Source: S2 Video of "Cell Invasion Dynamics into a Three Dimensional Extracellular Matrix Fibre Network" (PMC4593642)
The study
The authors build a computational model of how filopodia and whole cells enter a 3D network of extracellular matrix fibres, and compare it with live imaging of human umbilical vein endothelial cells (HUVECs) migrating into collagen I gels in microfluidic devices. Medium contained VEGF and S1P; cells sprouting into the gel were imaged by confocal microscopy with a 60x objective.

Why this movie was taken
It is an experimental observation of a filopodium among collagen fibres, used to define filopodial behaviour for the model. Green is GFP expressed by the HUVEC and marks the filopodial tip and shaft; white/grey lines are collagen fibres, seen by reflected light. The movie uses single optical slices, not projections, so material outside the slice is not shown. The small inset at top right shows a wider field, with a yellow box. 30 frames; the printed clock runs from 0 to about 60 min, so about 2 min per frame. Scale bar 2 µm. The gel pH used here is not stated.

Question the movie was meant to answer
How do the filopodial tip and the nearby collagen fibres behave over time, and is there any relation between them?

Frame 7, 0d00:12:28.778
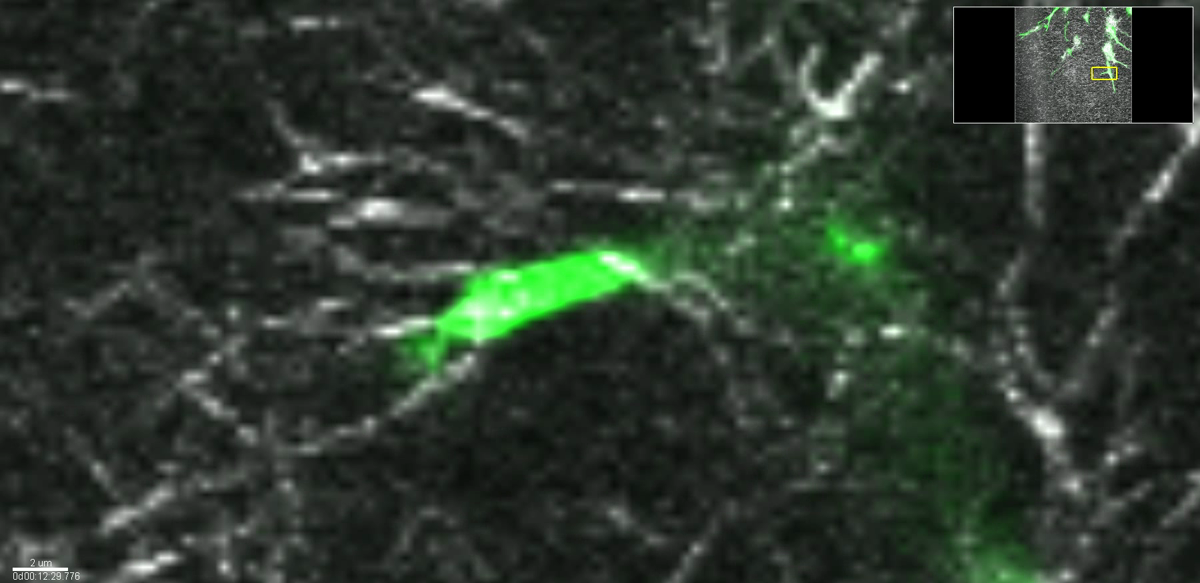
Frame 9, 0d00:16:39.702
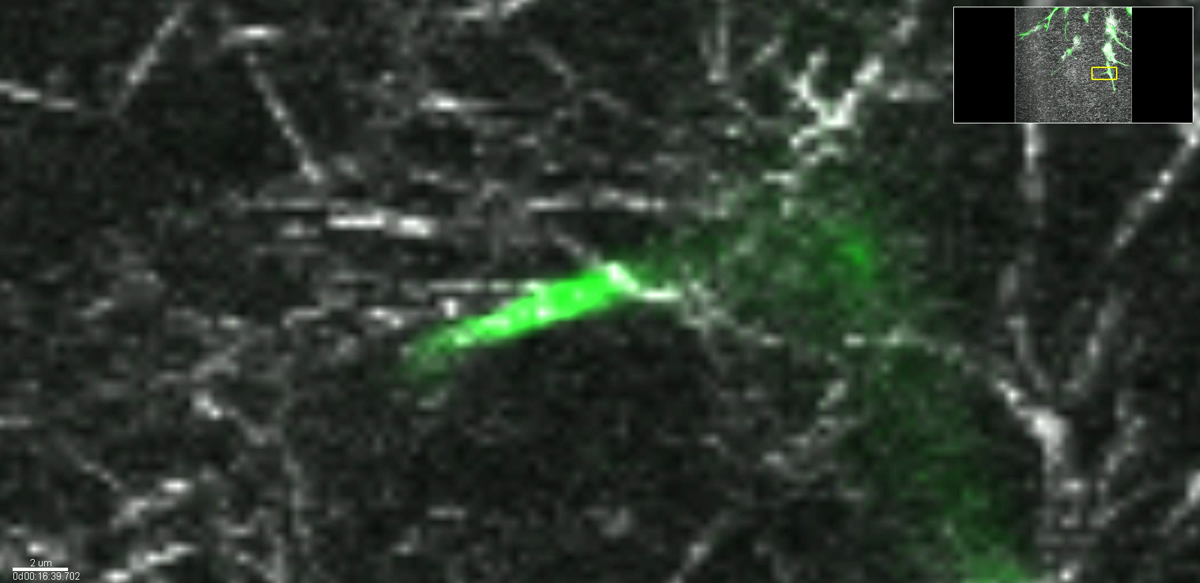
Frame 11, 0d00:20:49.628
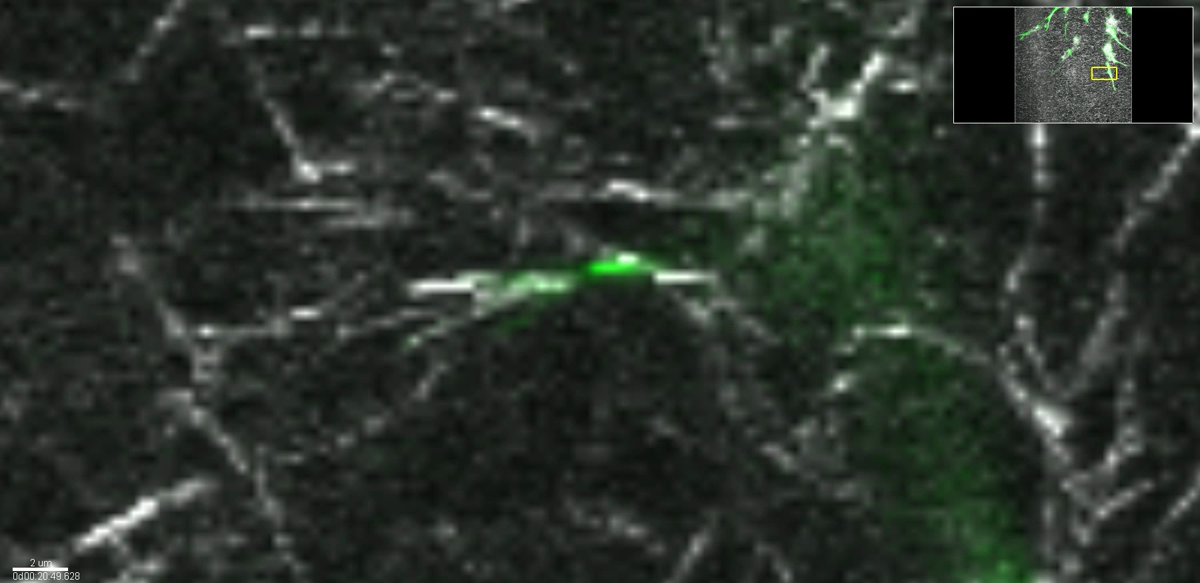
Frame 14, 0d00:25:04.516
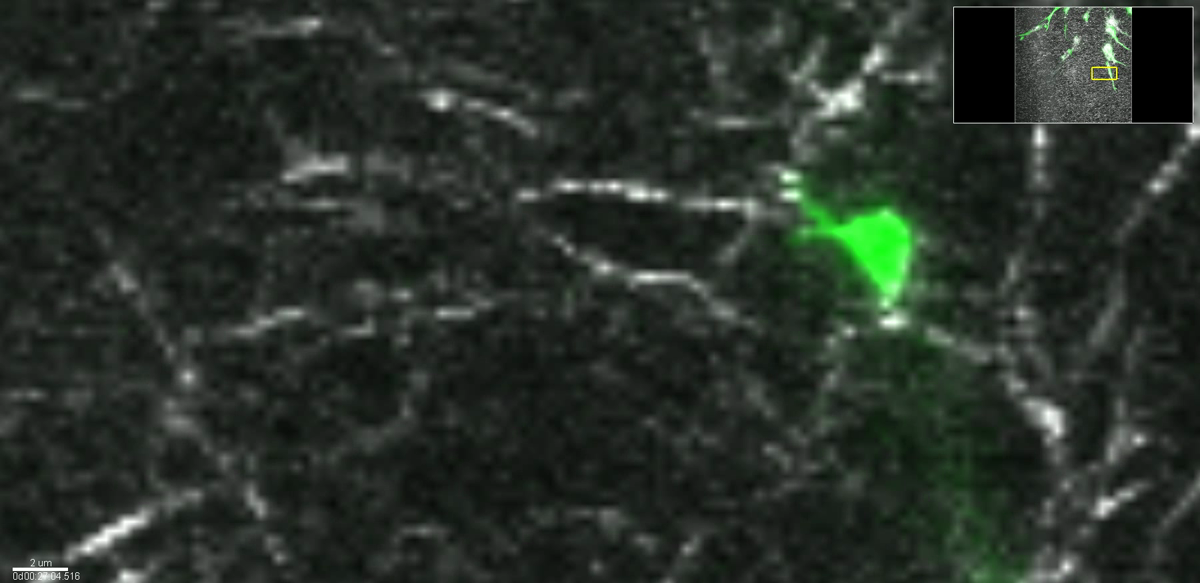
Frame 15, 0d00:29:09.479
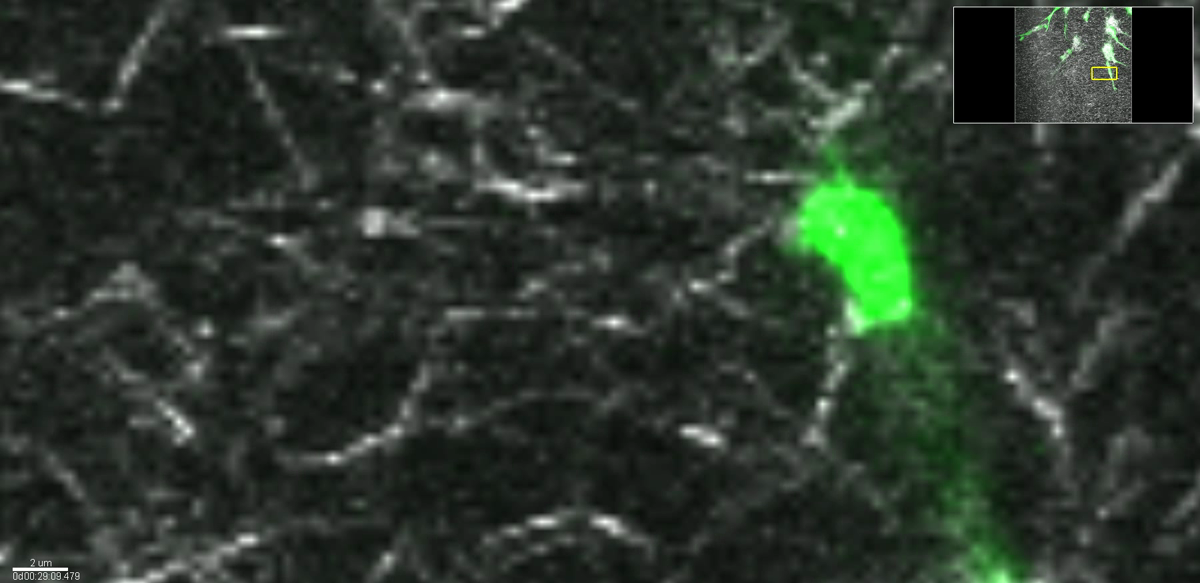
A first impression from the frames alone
The branch drains to a thread, then leaves more than one weak GFP strand on the fibres. Seen: the branch goes from a stout rod (frame 8) to a taper (9) to a thread (10) while losing little length in the slice. In frame 11 its outer part is no longer one thread but at least two faint GFP streaks, one overlapping a bright collagen strand and one just beside it, with a brighter piece behind. The notes' projection shows the tip coming back about 4.5 µm over 17-21 min with the branch still tethered. Inference: cytoplasm may drain back before the last adhesions let go, leaving membrane or actin threads on separate fibres. Collapse would then be emptying followed by release, not simple shortening. Retraction fibres are well known on flat substrates. Splitting onto individual collagen fibres in 3D would bear on how release is modelled.

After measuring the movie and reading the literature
A cell branch thins before most shortening
In one side branch of a blood-vessel cell in a collagen gel, the outer part thinned and dimmed strongly over about four minutes while the tip moved back only about one to three micrometres, and most shortening followed; a faint fork of threads was seen in one frame.

Limits first. The z-stack, a second marker, faster sampling and myosin inhibition are unavailable, so the cause is untested. The evidence is one branch; of two retracting branches measured, one shows the claimed order.

The branch is the paper's Filo A, whose rapid retraction from 18 min is already plotted as length and tip speed. The new question is how it collapses.

The thinning is real. A slice can thin because the plane moves, and the collagen pattern does change. But S12, a projection of the same branch with the same clock, thins too. From frame 8 to 10, 7-10 µm from the root, width fell from 2.31 to 0.86 µm and display signal by 88%. The outermost projected GFP retreated only 0.6-2.7 µm, depending on threshold. The authors' length fell about 10%, then about 6 µm in the next interval. So thinning came before most shortening. Against this, the length still joined to the cell fell from 17.1 to 11.4 µm over those frames because a gap opened in the thread. The far piece may have been held by an unseen thin link, or already detached. Clipped display levels cannot decide.

The second branch, in S11, does not repeat the order clearly. Between frames 7 and 17 its signal 8-12 µm along the strip fell 78%, but its tip also went steadily from 22.5 to 14.8 µm. That fits a taper sliding back.

The fork in frame 11 is weaker. Two green arms are separated by a valley near background over a short stretch, and collagen elsewhere gives no such signal. One arm overlies bright collagen. The other lies over dark gel, almost where the frame 10 thread ran; the projection shows only specks there. A forked residual tether is plausible, because earlier tips were forked and the authors draw several adhesion points on separate fibres. Encoder residue remains a serious rival. By frame 12 the arms are gone from the slice, so nothing is shown to be left on the fibres.

Drainage of cytoplasm and late release of adhesions are inference. Actin loss or contraction would look alike with one GFP label. Retraction fibres in 3D matrix and uncoupling of adhesions from collagen are known. What remains new is width measured beside tip position in one retracting endothelial branch. I rate it a new case of a known kind. The deciding test is the raw stack of frames 9-12, then membrane and actin markers at 10-20 s in several branches.

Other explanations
1. Slice or focal drift as sole cause of thinning: about 5%. For: collagen pattern changes (correlations 0.68-0.80 over frames 8-13), which probably exaggerates frames 12-13. Against: the projection thins too.
2. Thinning and shortening are one process (tapered cone sliding back, or thread breaking so true length falls with width): about 20%. For: connected length falls in frames 8-10; second branch. Against: outermost GFP retreats only 0.6-2.7 µm and the authors' length falls about 10%.
3. Lower arm in frame 11 is encoder residue, a mixed frame or an oblique crossing of one thread: about 35%. For: coincides with the old path; blocky video; former-green pixels stay 6-11 above background in several frame pairs and 28 above in 11 to 12; absent in S12 beyond specks. Against: it has its own peak of about 35 and a valley near background at x=510-520.
4. Collagen bleed-through: under 2%.
5. Bleaching: under 2%; cell body stays bright by eye in S12, not measured.
6. Strands that persist on collagen: about 10%. Against: arms not seen in frame 12; sub-detection remnants not excluded.

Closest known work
Nearest opened: PMC4593642 (source): the same event as length and speed. New here: width and signal measured beside tip position, and the one-frame fork.
PMC4643399 (passages opened): 3D collagen adhesions tug repeatedly then uncouple from fibrils during retraction. Same: loss of hold in 3D. Differs: adhesions, not thinning.
PMC6863396 (passages opened): rear of cells in 3D matrix retracts with few small retraction fibres and rare long cables. Retraction fibres in 3D are thus known; differs in being the rear and in cell type.
PMC2764386 (passages opened): fibroblast protrusions extend and retract in collagen, with reflection imaging; activity index from projected area.
PMC11378911 (passages opened): endothelial retraction on collagen-coated glass, structures resembling retraction fibres, tethered balloons left at retraction sites under SLK/LOK inhibition. 2D.
PMC9786993, PMC5674152, PMC13578904 (not opened, abstracts only): retraction fibres, their breakage, and contraction in membrane nanotubes.
No paper found separates width from tip position for an endothelial branch in collagen; title/abstract searches cannot prove absence.

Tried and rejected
Bleed-through: rejected. Slice drift as sole cause of thinning: rejected. Codec ghosting: six frame pairs, not conclusive. First width script failed at the border; rerun completed threshold 15 only, and its S2 part did not run. First S11 strip misplaced, redone. First registration gave no output; redone coarsely (GFP r=0.89; collagen r=0.28, median 0.15; the two fits differ by about 12 px, 0.4 µm). Idea that the paper's fastest retraction is partly a display effect: dropped as a claim. The slice reaches beyond the projected tip in frame 11 by 0.6, 1.3 or 3.2 µm by threshold, the largest resting on one weak patch, but frame 13 also gives +1.0 µm at the lowest threshold, all other frames 5-12 give -0.5 to -3.1 µm, and the authors may have tracked unclipped data.

